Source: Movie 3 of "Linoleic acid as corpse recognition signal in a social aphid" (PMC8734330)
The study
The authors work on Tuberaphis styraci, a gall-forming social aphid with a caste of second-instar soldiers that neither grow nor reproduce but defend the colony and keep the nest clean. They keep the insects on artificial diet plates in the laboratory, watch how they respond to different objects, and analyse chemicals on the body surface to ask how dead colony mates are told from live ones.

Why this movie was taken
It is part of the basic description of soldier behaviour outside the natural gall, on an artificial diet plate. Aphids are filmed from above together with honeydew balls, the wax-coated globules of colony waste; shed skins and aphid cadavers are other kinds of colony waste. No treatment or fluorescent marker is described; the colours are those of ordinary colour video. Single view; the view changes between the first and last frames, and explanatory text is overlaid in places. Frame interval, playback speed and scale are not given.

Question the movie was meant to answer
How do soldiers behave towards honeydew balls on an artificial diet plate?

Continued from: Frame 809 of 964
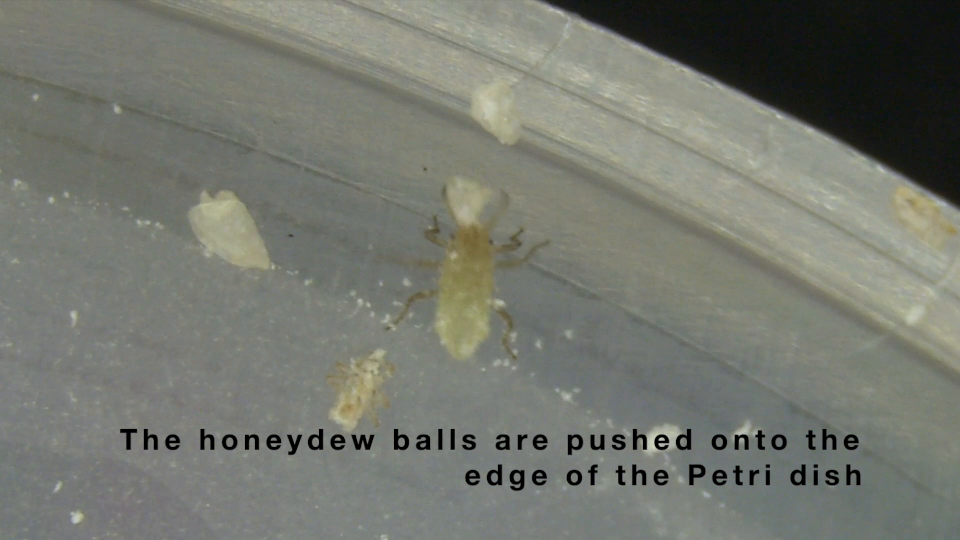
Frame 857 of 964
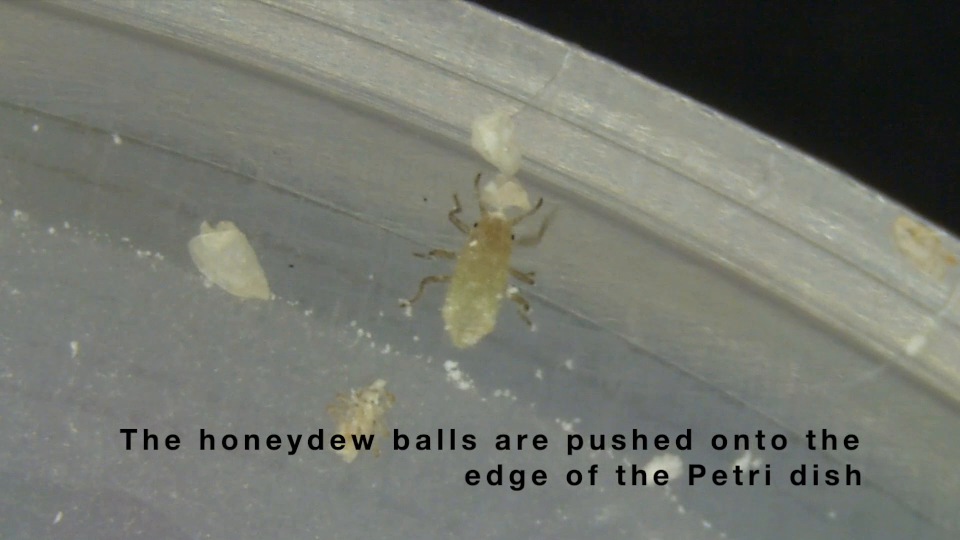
The second soldier brings the rounded honeydew ball out to the larger one already lodged on the rim, so the two pieces now touch there. It gains about a third of a body length, creeping at first and moving faster in the second half. The hindlegs stretch behind while the body inches forward, then step up one after the other, first on one side and then on the other. Such alternation would let some feet hold ground while others reset for thrust.

The head and thorax have probably crossed onto the rim. The soldier's outline is barely shorter than on the floor, so the surface there is not steep, and a view from above cannot show whether it rises or falls. The body swings slightly as it goes, and the rounded ball rolls to show a broader face and slides toward one side of the head but is not lost. Unlike the larger ball, this one travels with the head throughout, so sustained pushing can carry waste onto the edge without a sudden leap.

The larger ball has not yet shifted on contact, and the probable shed skin or cadaver remains behind.

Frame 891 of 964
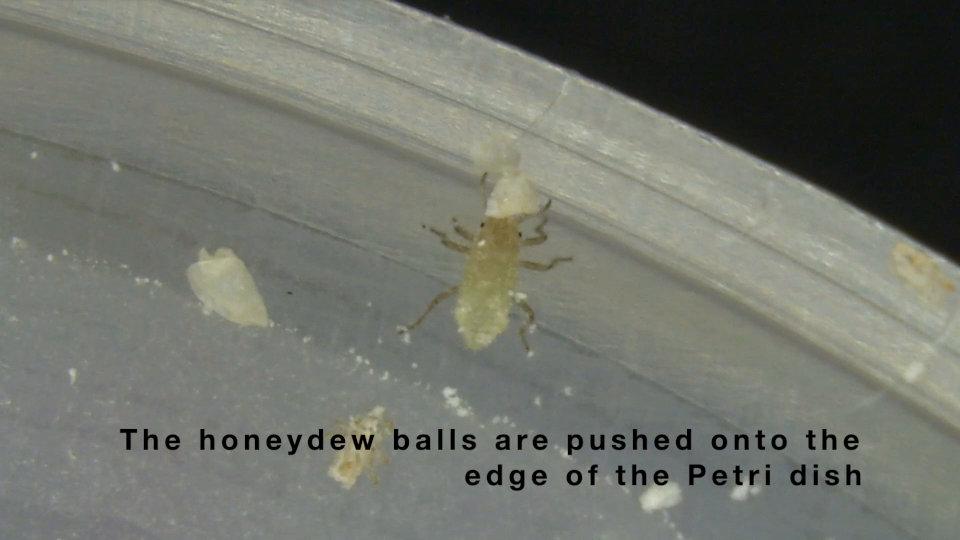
The second soldier keeps pressing the rounded honeydew ball outward over the rim and jams it against the larger one already there. Measured against the waste lying on the plate, the insect gains about a quarter of a body length, in a slow creep without a clear surge. The added load probably resists it.

The soldier's wax-tipped hind feet stay planted while those legs straighten behind the advancing abdomen, and both middle legs swing forward to new holds around the middle of the interval. This strengthens the idea that the hindlegs supply thrust while other legs reset.

The rounded ball turns a broader face and now overlaps the larger ball's near end, whose far end stays roughly in place. The larger ball is therefore probably wedged or tipped rather than carried farther.

The probable shed skin or cadaver lies still beyond the soldier's reach; with no leg caught on it, it no longer moves, as snagging predicts.

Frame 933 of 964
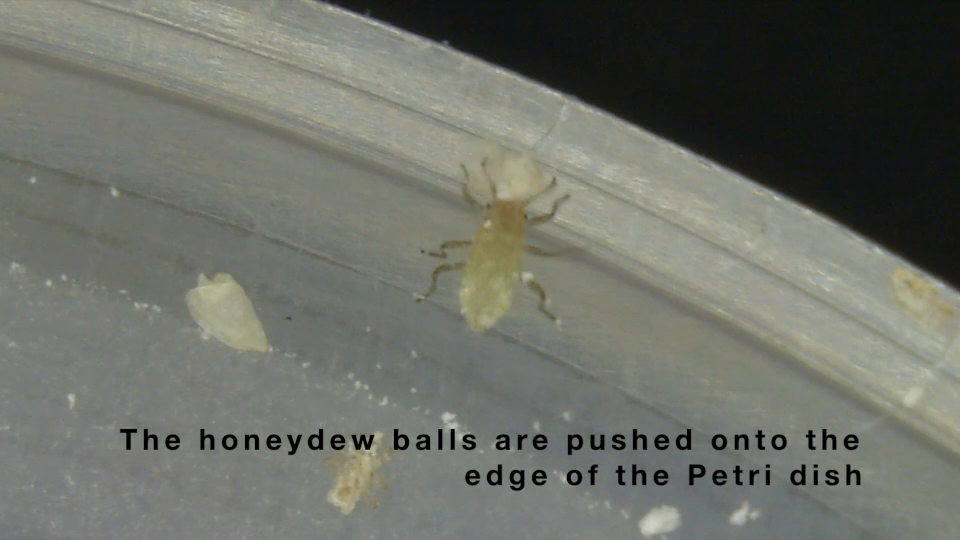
The second soldier drives the honeydew balls farther out over the rim, again in uneven bouts. It gains about a third of a body length: an early push, a near-standstill, one late surge, then another stall. One hindleg is drawn in to a new foothold early while its partner stays stretched behind, and the partner follows just before the surge. This repeats the alternation seen nearer the floor, so resetting the hindlegs probably restores thrust when a push runs out.

The rounded ball moves with the head and now overlaps the larger one so fully that they look like a single mass. The larger ball may be tipping or folding behind it, because the load's far end advances much less than the soldier does. The antennae lie along the sides of the load, probably sensing its position, and one foreleg swings forward beside it, perhaps to steady it or simply to gain a new hold.

The soldier has neither dropped the waste nor turned back, so the edge has not yet ended its pushing.

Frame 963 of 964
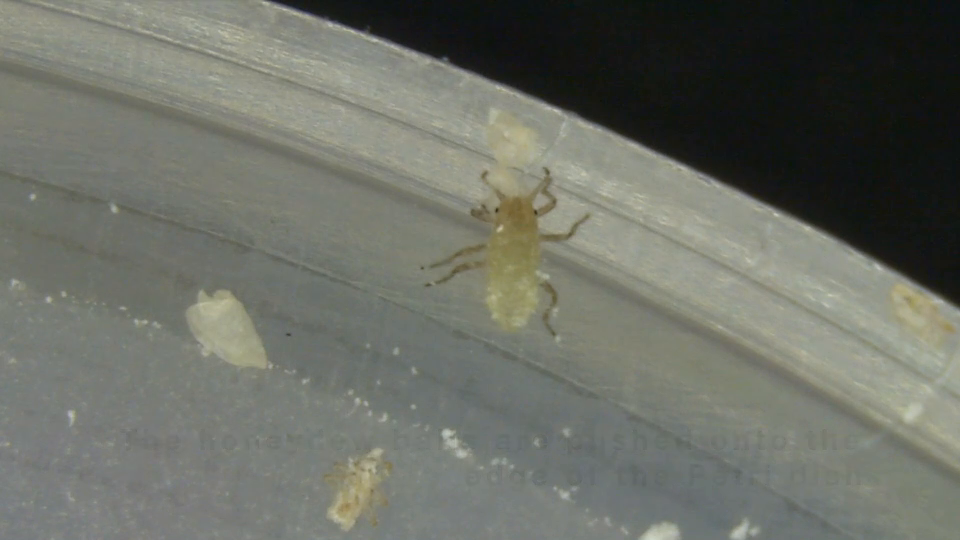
The second soldier sends the larger honeydew ball farther out over the rim, where it now lies near the outer lip, while the rounded ball stays at its head. Measured against the waste on the floor, the insect itself gains only about a seventh of a body length, and its abdomen swings into line behind the load. The load's far end, after hardly moving, shoots ahead by about two-fifths of a body length between frames 949 and 951, then stays put.

The two outlines are distinct again, which supports the idea at frame 933 that the larger ball had been tipped behind the rounded one. Its sudden release probably let it spring flat or slide outward. One hindleg steps up just before, which could have renewed the thrust; static attraction may have helped; and a foreleg flick is possible, since a foreleg folded beside the load unfolds as the ball goes.

The soldier then keeps its head on the remaining ball, the antennae on either side of it and a hindleg still braced behind. Two soldiers have thus pushed honeydew balls outside a gall, and this one has carried waste onto the edge, though whether it aimed there remains unknown.

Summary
Gall aphids excrete sugary honeydew. Wax coats the droplets, so this waste rolls instead of wetting the nest, and sterile soldiers can push it away. Here, soldiers do so on a diet plate. The first soldier braces its legs and rams a ball with its head in bouts (frames 121–469), pausing and swinging the load sideways between pushes. The ball vanishes abruptly between frames 427 and 429, which the authors attribute to static electricity. The soldier then stops with its antennae spread and, by frame 469, has not taken another ball.

After a cut at frame 471, another soldier pushes two balls. They part suddenly between frames 593 and 595, but it later turns behind the larger one and brings both to the dish edge by frame 771. The larger ball jumps outward over the rim between frames 791 and 793 and again between 949 and 951, while the soldier follows onto the rim, resetting its hindlegs alternately and keeping the rounded ball at its head. Other waste mostly jerks along at trailing legs, probably snagged. Nearby aphids do not visibly help.

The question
Soldiers push honeydew balls with their heads, slowly and persistently, on an artificial diet plate as they do in their natural galls [PMC7806863]. The movie answers this clearly for the action itself: ball and head advance together at frames 121–227 and 257–399, and another individual pushes its load to the edge and out over the rim at frames 577–963. It answers only partly for the wider behaviour. Two chosen individuals cannot show how often soldiers push, and another probable soldier stayed idle beside balls throughout the first scene. This movie has no comparison with other objects, though in a companion movie of the same study a soldier pushes an aphid cadaver off the dish edge. Neither an intention to clear the floor nor a choice of the edge as a dump can be shown.

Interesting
1. Balls leave the load far faster than soldiers push (frames 427–429, 593–595, 791–793, 949–951), each within a frame or two. Charge on dry wax may help remove waste or hold it on plastic, but elastic release of a tipped piece is possible too. A foreleg moves with the last jump, but the forelegs look unchanged across the one at 791–793. I am confident of the jumps, not their cause. High-speed filming on conductive and insulating plates, with and without an ioniser, would test this.

2. The second soldier keeps pushing out over the rim (frames 809–963). Contact with a load, perhaps monitored by the antennae that lie along it, may sustain pushing until it is lost, without any destination cue; the first soldier's stop fits this. Confidence is low to moderate. Removing loads mid-push, or offering ramps, walls and openings, would test it.

3. One soldier works while another stands idle near balls (frames 121–469). Age is a strong candidate: in this species, 10-day-old soldiers clean, whereas 20-day-old ones attack or do neither [PMC7806863]. The idleness is clear, but the ages of these two are unknown, and position or recent activity could also matter. Offering age-marked soldiers a standard ball repeatedly, and then a fine brush to provoke attack, would show whether the idle ones are older defenders.

